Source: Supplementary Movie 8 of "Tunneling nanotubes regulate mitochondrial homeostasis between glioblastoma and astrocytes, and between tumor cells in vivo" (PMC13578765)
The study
The authors film thin membrane bridges between cells, called TNTs, in cultured glioblastoma cells, in co-cultures with astrocytes and in mouse tumors, and ask whether and how mitochondria use them. They sort TNTs by whether they contain actin only or actin plus microtubules.

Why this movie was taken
It belongs to the part on what TNTs are made of and how that relates to mitochondria. U251 human glioblastoma cells in 2D culture, with no drug treatment mentioned, co-express mito-dsRED (mitochondria, red), LifeAct-BFP2 (actin, blue) and GFP-tubulin (microtubules, green); overlapping signals give mixed colors such as yellow and cyan. Left: overview of cells, scale bar 10 µm. Right: magnified view of the TNT, scale bar 5 µm; the area below it is black in the first and last frames. The white circle marks the tracked mitochondrion. Live confocal imaging, one frame every 2 min; the printed clock, read as h:min, runs from 00:00 to 01:04.

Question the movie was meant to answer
Which cytoskeletal markers are seen in the TNT, and what does the circled mitochondrion do over time?

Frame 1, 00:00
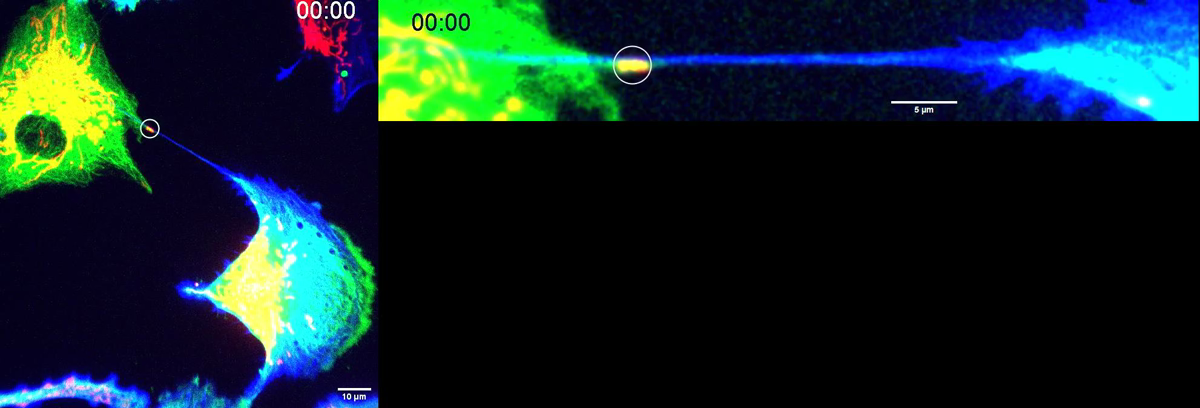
Two U251 glioblastoma cells are joined by a tunneling nanotube, a thin membrane bridge stretched across a gap of roughly 20–25 µm. In other work, such bridges are held up by actin filaments, and some also contain microtubules. Microtubules carry mitochondria over long distances by kinesin and dynein, whereas myosins can move cargo along actin. Which tracks a bridge contains may therefore decide whether a mitochondrion can enter, how fast it travels and whether it reaches the other cell.

At the start, LifeAct marks the whole bridge, which widens into the actin-rich edge of one cell. A much fainter GFP-tubulin line also runs along the bridge from one cell to the other. Tubulin signal on the bridge is several times that of equally LifeAct-bright, tubulin-poor edges of the LifeAct-rich cell, so it is unlikely to be actin-channel bleed-through. It is probably one or a few microtubules, although soluble tubulin filling the tube could look similar. The bridge thus seems to offer both kinds of track. An actin strand continues from it over or into the tubulin-rich cell's cytoplasm; this view cannot show whether the two cytoplasms are continuous.

The circled mitochondrion, about 2–3 µm long, lies along the bridge just outside the tubulin-rich cell, separate from that cell's mitochondrial network. That cell is its likely source, but its entry was not filmed. Its direction is still unknown.

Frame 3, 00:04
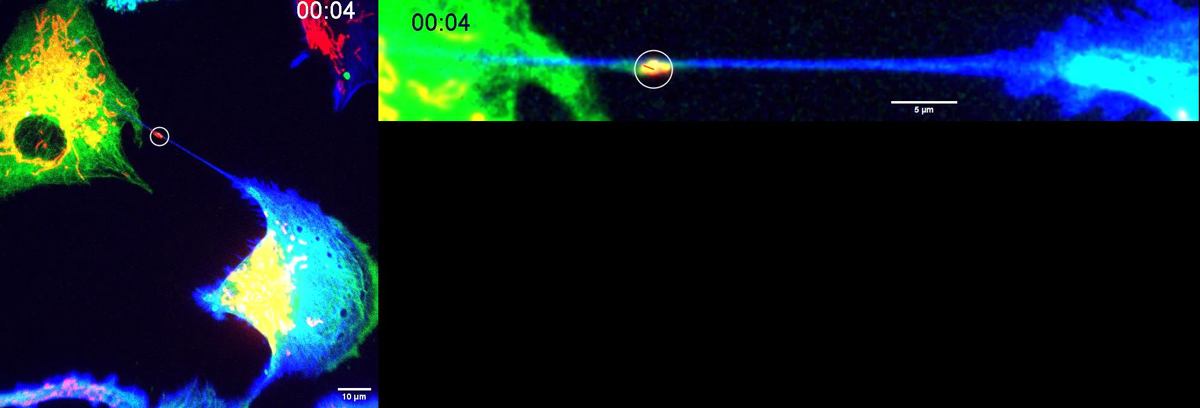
The circled mitochondrion is moving outward along the bridge, away from the tubulin-rich cell and toward the LifeAct-rich one. It advances in both 2 min steps, about 2–4 µm in total, so it averages at most about 1 µm/min. In other work, kinesin in cells such as neurons moves mitochondria at several tenths of a micrometre per second, but mitochondria in microtubule-containing nanotubes between heart cells average only about 1 µm/min, and slow down when microtubules or kinesin-1 are removed (PMC5833423). This pace therefore suits microtubule transport in a nanotube, but hidden pauses mean that it cannot identify the motor.

The bridge itself is lengthening. The LifeAct-rich cell is pulling in its tail and shifting away, so its actin-rich edge recedes by a few micrometres and the mitochondrion comes no closer to it. Stretching probably contributes to the displacement, although the organelle also gains ground on its likely source cell. LifeAct remains continuous. The faint GFP-tubulin line also still runs through the mitochondrion and on to the other cell, with no clear break, so a tubulin-containing track probably lies ahead of the organelle as well as behind it.

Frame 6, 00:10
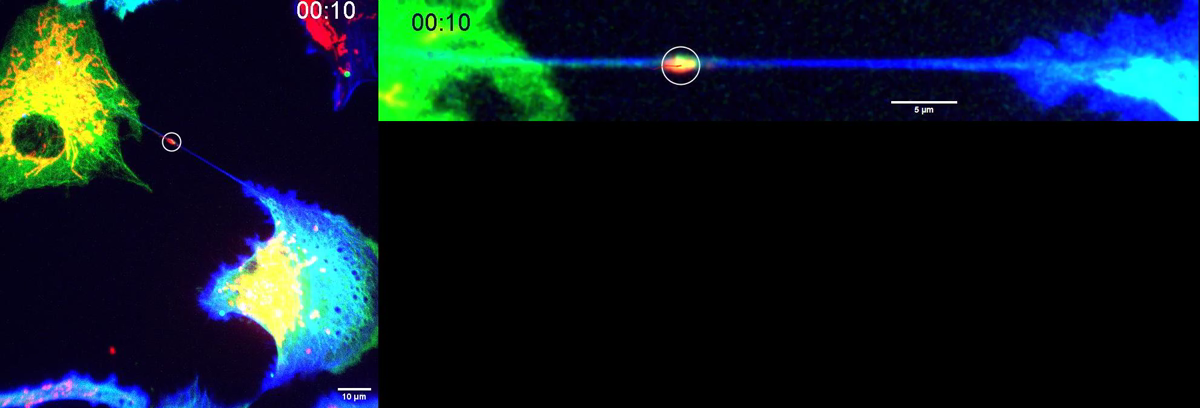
The circled mitochondrion keeps moving toward the LifeAct-rich cell, advancing in every 2 min step and covering about 4 µm in the overview in 6 min (roughly 0.7 µm/min), with no reversal. It leaves the tubulin-rich cell farther behind, yet its distance to the other cell's actin-rich edge hardly changes, because that edge recedes by about 3 µm.

Even stretching of the bridge would move an organelle this near the source cell by only about 1 µm, so it does not account for the advance. A motor could be pulling the mitochondrion along the bridge. Alternatively, the bridge may lengthen mainly at the source end, with the retreating cell towing actin and attached cargo together; the nearly constant distance suits towing, but these frames cannot separate the two.

The bridge's tubulin is being remodelled while its actin stays put. GFP-tubulin drops to background along roughly 10 µm of the middle from 00:06 to 00:10, although LifeAct there is undiminished. Tubulin remains from the source cell through the mitochondrion to several micrometres ahead of it, and as a separate stretch at the LifeAct-rich end. Microtubules from the two cells have probably shortened or separated as the bridge lengthened, although the faintest signal may be lost to compression. The organelle still rides a tubulin-containing stretch, so microtubule motors remain possible.

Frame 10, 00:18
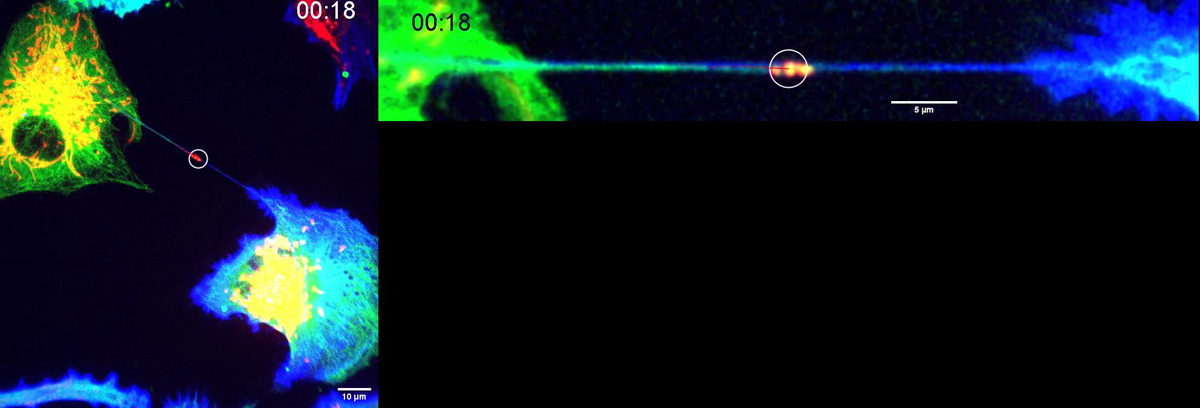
The circled mitochondrion is now gaining on the LifeAct-rich cell. It advances in every 2 min step, about 8–9 µm in total (roughly 1 µm/min), while that cell's actin-rich edge recedes only 1–2 µm. The remaining gap shrinks from about 25 to 18 µm, so towing by the retreating cell no longer explains the movement by itself. A motor could be pulling the organelle, or actin flowing toward the LifeAct-rich cell could be carrying it.

The bridge's tubulin is becoming continuous again. At 00:12–00:14 GFP-tubulin runs from the source cell through the mitochondrion and several micrometres beyond it, with a gap of about 5–7 µm before the LifeAct-rich cell. By 00:16–00:18 that gap has closed, and a faint tubulin line spans the whole bridge, ahead of the organelle as well as behind. The first 12 µm or so from the tubulin-rich cell brighten most strongly by 00:18, while nearby LifeAct does not, so added microtubules growing in from that cell are likely, although soluble tubulin could contribute. In other nanotubes, growing microtubule tips advance about 0.2 µm/s (PMC4572865), fast enough to bridge such a gap between frames. The mitochondrion's faster run therefore takes place on a bridge that offers both actin and, probably, microtubules, and its pace cannot say which it uses.

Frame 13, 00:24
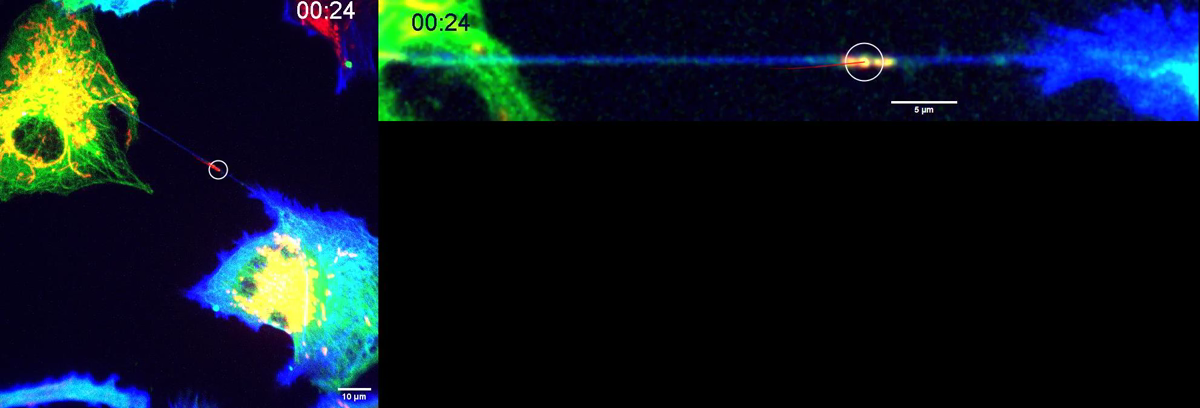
The circled mitochondrion keeps moving toward the LifeAct-rich cell, advancing in all three 2 min steps and covering about 6–7 µm (roughly 1 µm/min). The recipient's actin-rich edge now stays nearly in place, so the gap ahead shrinks from about 18 to 13 µm. With little further stretching or towing, transport along the bridge, by a motor or by flowing actin, becomes the better explanation. The organelle looks beaded, but its lobes travel together, so there is no clear sign of fission.

Meanwhile GFP-tubulin behind it dims about fourfold by 00:24, while LifeAct beside it keeps its brightness, so a focus shift alone is an unlikely cause. Some of the microtubules that had grown in from the source cell have probably shortened again, or soluble tubulin has left. A faint tubulin line nevertheless still connects the source cell to the mitochondrion. Ahead, tubulin is patchy but reaches close to the recipient in each frame, with a short break just before the recipient at 00:20. The mitochondrion does not slow overall as the line dims, so it does not depend on the amount of tubulin behind it; a single remaining microtubule would be enough, and myosin or flowing actin could also do the work.

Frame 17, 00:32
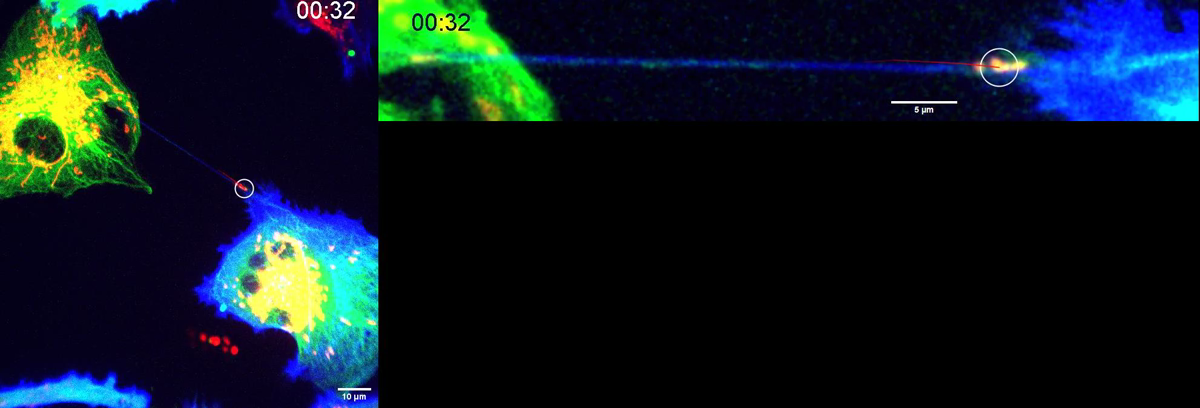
The circled mitochondrion has reached the LifeAct-rich cell: its leading tip now touches the actin-rich edge where the bridge broadens, although entry into the cell body is not yet visible. It advanced in all four 2 min steps, by about 2–3 µm each and 10 µm in total. At roughly 1.25 µm/min, this is slightly faster than before, with no resolved pause or reversal. The recipient's edge changes shape but hardly shifts overall, so net transport closed the gap, not the cell coming to meet its cargo.

LifeAct spans the bridge and fans out into the recipient's edge. At 00:26–00:28 a faint GFP-tubulin line still runs along most of the bridge behind the organelle, and tubulin also links its leading end to the recipient. The bridge then loses tubulin just behind the mitochondrion: at 00:30 only the first 12 µm or so from the source cell keep it, and at 00:32 about 20 µm do, leaving a gap of several micrometres behind the organelle. Microtubules probably shorten and regrow here. The break opens only after the mitochondrion has passed, and tubulin still surrounds its tip, so microtubule transport remains at least as plausible as myosin or flowing actin for this last stretch.

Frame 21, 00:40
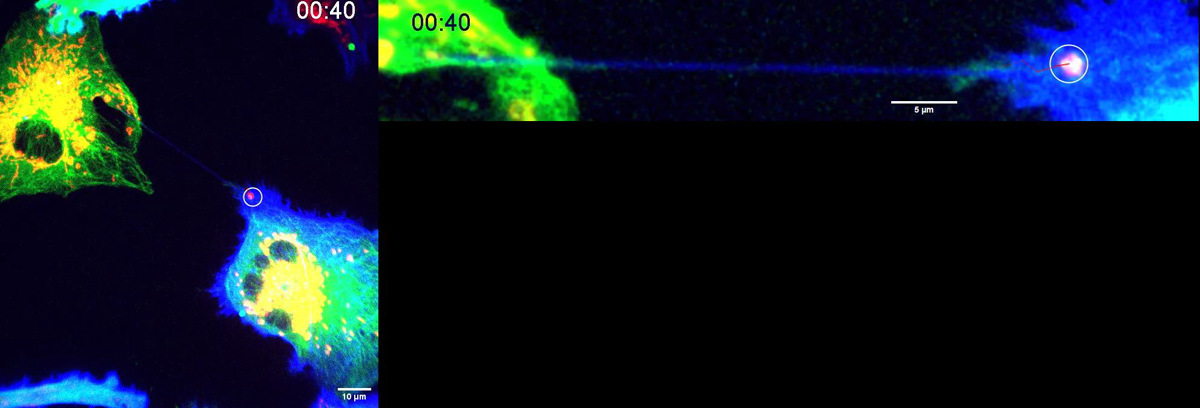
The circled mitochondrion crosses from the bridge into the LifeAct-rich cell's periphery. It is at the bridge's flared mouth at 00:34, and by 00:40 LifeAct surrounds it, still far from that cell's mitochondrial network. This view cannot rule out that it lies above or below the cytoplasm, but its unbroken path along the bridge supports entry. The actin-rich edge also spreads back around the bridge mouth, so the recipient probably helps enclose it.

The organelle slows to about 0.5 µm/min in the overview, advancing roughly 4 µm in 8 min. It bends at 00:34 and then becomes compact and rounded. It has probably lost the narrow tube's confinement and met a dense actin meshwork, although stress rounding or end-on viewing could look similar.

As the cargo leaves, the bridge loses the tubulin that had run along it. LifeAct still spans it, but GFP-tubulin is at background through the middle, and the stretch attached to the source cell shortens from about 11 µm at 00:34 to a few micrometres by 00:40. A patch remains at the recipient's mouth, behind the organelle. Microtubules have probably withdrawn toward both cells, leaving a mainly actin-supported bridge.

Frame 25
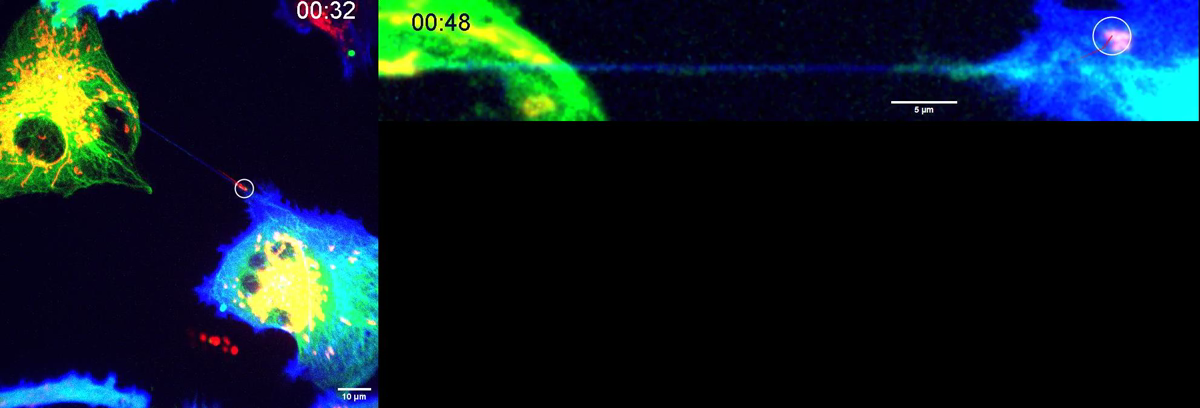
The circled mitochondrion remains in the LifeAct-rich cell's actin-rich periphery and edges inward, covering about 1.5–2 µm in the overview over the 6 min to 00:46, down to roughly 0.3 µm/min. The magnified view shows it still advancing at 00:48 while leaving the bridge's axis sideways, as expected for an organelle freed from a narrow tube; this strengthens the case for entry. Its apparent return to the bridge is not reversal, because the overview shows 00:32 again. It stays compact and, at 00:46, lies about 10 µm from the recipient's mitochondrial network, with no sign of fusion. Dense actin probably slows it.

GFP-tubulin becomes clearer at the bridge mouth, reaching several micrometres back into the bridge by 00:46–00:48. At 00:48 a faint, broken tubulin line also reaches out from the source cell to about half the bridge's length, leaving a gap of several micrometres between the two. Microtubules from both cells are probably probing the bridge again, though soluble tubulin is possible. These stretches appear after the organelle has passed, so they report renewed growth and not the track that carried it. LifeAct still spans the bridge, while tubulin remains broken in the middle.

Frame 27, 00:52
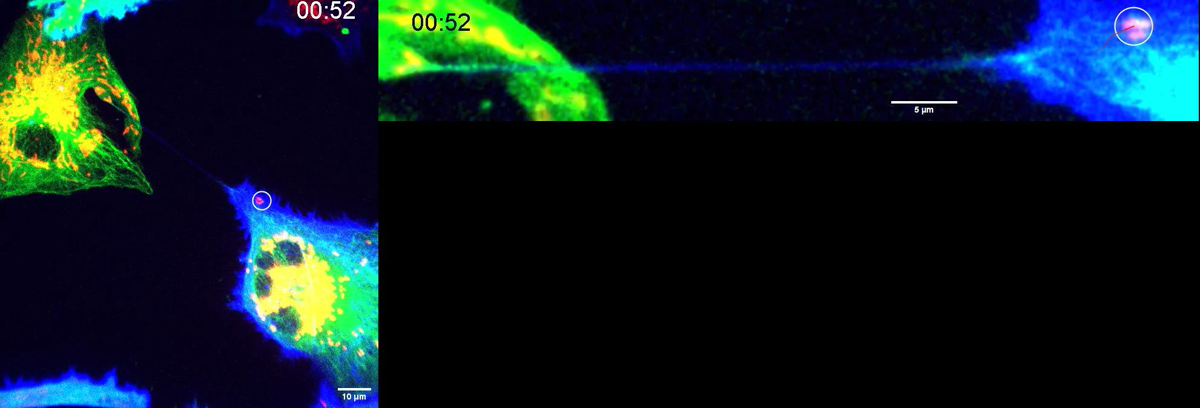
The circled mitochondrion stays inside the LifeAct-rich cell's periphery and creeps deeper, away from the bridge's axis. The magnified view shows about 1 µm of travel in the first 2 min step and about 0.6 µm in the second, or roughly 0.4 µm/min. That is about a third of its fastest pace on the bridge, which suits cargo drifting with cortical actin or being pulled through a dense meshwork. Both views now agree on its place, so there was no return to the source. It looks compact and slightly ring-like, as mitochondria can under stress, but it is near the resolution limit. It remains over 10 µm from the recipient's network, with no sign of fusion.

The GFP-tubulin that reached back from the bridge mouth at 00:48 has largely faded by 00:50, with only a faint trace at 00:52. If it was recipient microtubules extending, as I suggested, they did not persist. LifeAct still spans the bridge, which outlasts the delivery.

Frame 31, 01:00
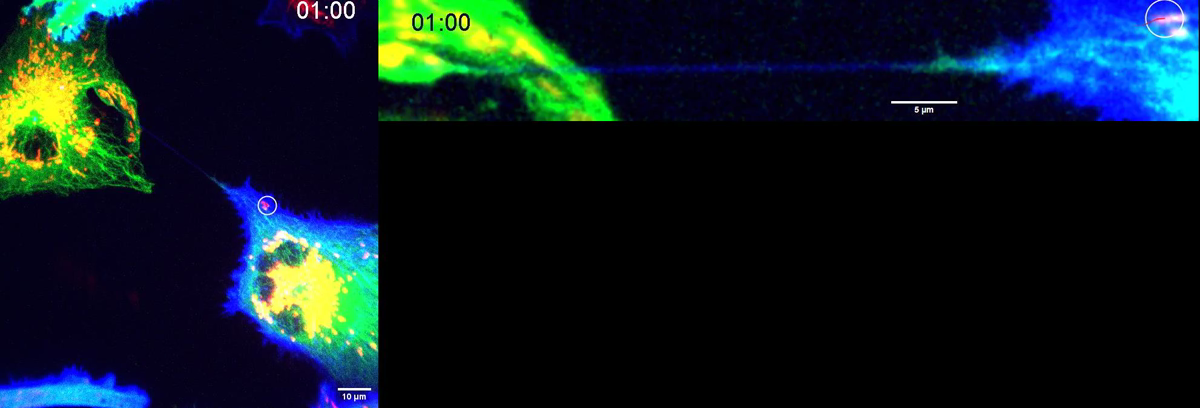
The circled mitochondrion continues deeper into the LifeAct-rich cell, moving a little over 2 µm in 8 min (about 0.3 µm/min). Its magnified position advances in every step, unevenly and without reversal, as expected for cargo worked through dense actin. It looks less rounded by 01:00, with a bright patch beside it that could be its other end or a second organelle. It still has not joined the recipient's main network.

GFP-tubulin makes another excursion from the recipient's mouth into the bridge. It reaches back several micrometres at 00:56, becomes patchy at 00:58 and is shorter by 01:00. Repeated advance and retreat suits microtubules growing and shrinking, although soluble tubulin remains possible. LifeAct alone is clear through the middle.

At the other end, the LifeAct strand crosses a gap in the tubulin-rich cell, so the bridge probably passes over or under its margin and anchors farther in. Tubulin-rich cytoplasm creeps 1–2 µm along the strand there, perhaps using it as support.

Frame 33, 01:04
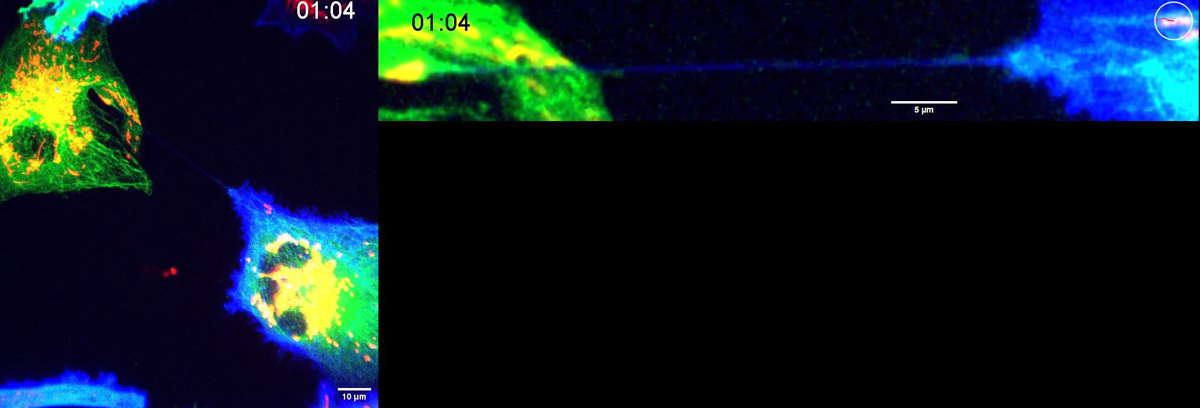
The circled mitochondrion has almost settled in the LifeAct-rich cell's periphery, moving about 0.7 µm in 4 min (below 0.2 µm/min), slower than before. Dense actin probably holds it, or it lacks engagement with the recipient's microtubules. The neighbouring mito-dsRED patch keeps pace, so it may be part of the same organelle or tethered to it. Neither joins the main network, so delivery is seen here, but not fusion or function.

GFP-tubulin at the bridge mouth forms a wavy strand about 5 µm long at 01:02, bowing off the straight LifeAct line, then nearly vanishes by 01:04. That shape makes soluble tubulin less likely and suggests a bent microtubule, though a tubulin-containing protrusion beside the bridge could look similar. A shorter spur at the source end also fades.

Across the hour, LifeAct always spans the bridge. Tubulin spans it in the first frames and again during much of the crossing, then after delivery is mostly confined to its ends. The bridge that carried the mitochondrion therefore probably held both tracks, and the one-way crossing fits microtubule transport at least as well as actin-based transport, without identifying a motor.

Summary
Two U251 cells share a TNT in which LifeAct marks actin along the whole length throughout, with a fainter GFP-tubulin line beside it before and during the crossing. At 00:00 the circled mitochondrion, probably from the tubulin-rich cell, lies just outside it. Until about 00:10 the LifeAct-rich cell retreats and the bridge lengthens, so stretching or towing may contribute, and tubulin opens a gap in the middle. By 00:16–00:18 tubulin spans the bridge again. From 00:18 to 00:32 the recipient's edge hardly retreats while the mitochondrion closes the gap, so transport along the bridge dominates. It covers roughly 30 µm in 32 min, about 1 µm/min, with no resolved reversal. By 00:40 actin of the recipient's periphery surrounds it, and tubulin has gone from the bridge's middle. The mitochondrion slows to 0.3–0.4 µm/min, leaves the bridge's axis and nearly settles by 01:04, probably held by dense actin. The bridge outlasts the delivery, with tubulin coming and going mainly at its ends. Entry is well supported in this projected view, but the mitochondrion is not seen joining the recipient's network.

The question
Both cytoskeletal markers are seen in the TNT. LifeAct is present throughout, including 00:00, 00:32 and 01:04. GFP-tubulin is fainter and changes: it is continuous at 00:00–00:04, has a mid-bridge gap at 00:06–00:14, is continuous again at 00:16–00:18 and nearly so to 00:28, then breaks behind the mitochondrion from 00:30. The TNT therefore probably holds actin plus dynamic microtubules during the crossing, although soluble tubulin cannot be excluded. The mitochondrion's behaviour is clear: it moves one way from beside the tubulin-rich cell (00:00), along the bridge (00:18), to the recipient's edge (00:32) and into its periphery (00:40–01:04). While on the bridge it stays on a tubulin-containing stretch, which suits a microtubule motor. No motor or inhibitor was tested, so myosin or moving actin remains possible.

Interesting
First, the pace of about 1 µm/min matches the average reported for mitochondria in nanotubes between heart cells, where nocodazole or loss of the kinesin KIF5B slows them (PMC5833423). A microtubule motor in a tight tube is therefore a good candidate. Confidence is moderate, because 2 min sampling hides pauses and speed alone cannot name a motor. Faster imaging, nocodazole and kinesin, dynein or myosin inhibition would separate these.

Second, tubulin breaks, re-forms and finally clears from the middle while actin stays, with a bowed strand at 01:02. Microtubules probably probe the TNT from both cells and persist only for minutes, so one snapshot could wrongly class this bridge as actin-only. Confidence is moderate, because faint signal may be lost to compression; labelling growing tips with EB3 would test this.

Third, dark, rounded spaces appear around the recipient's mitochondrial network from about 00:10, number several by 00:24 and enlarge by 00:40. They may be vacuoles or macropinosomes, perhaps from stress or illumination, or nuclear lobes exposed as the cell changes shape. Their presence before entry argues against delivery causing them. Confidence is moderate that they are real and low about the cause; dextran uptake, a DNA stain and lower-light controls would help.

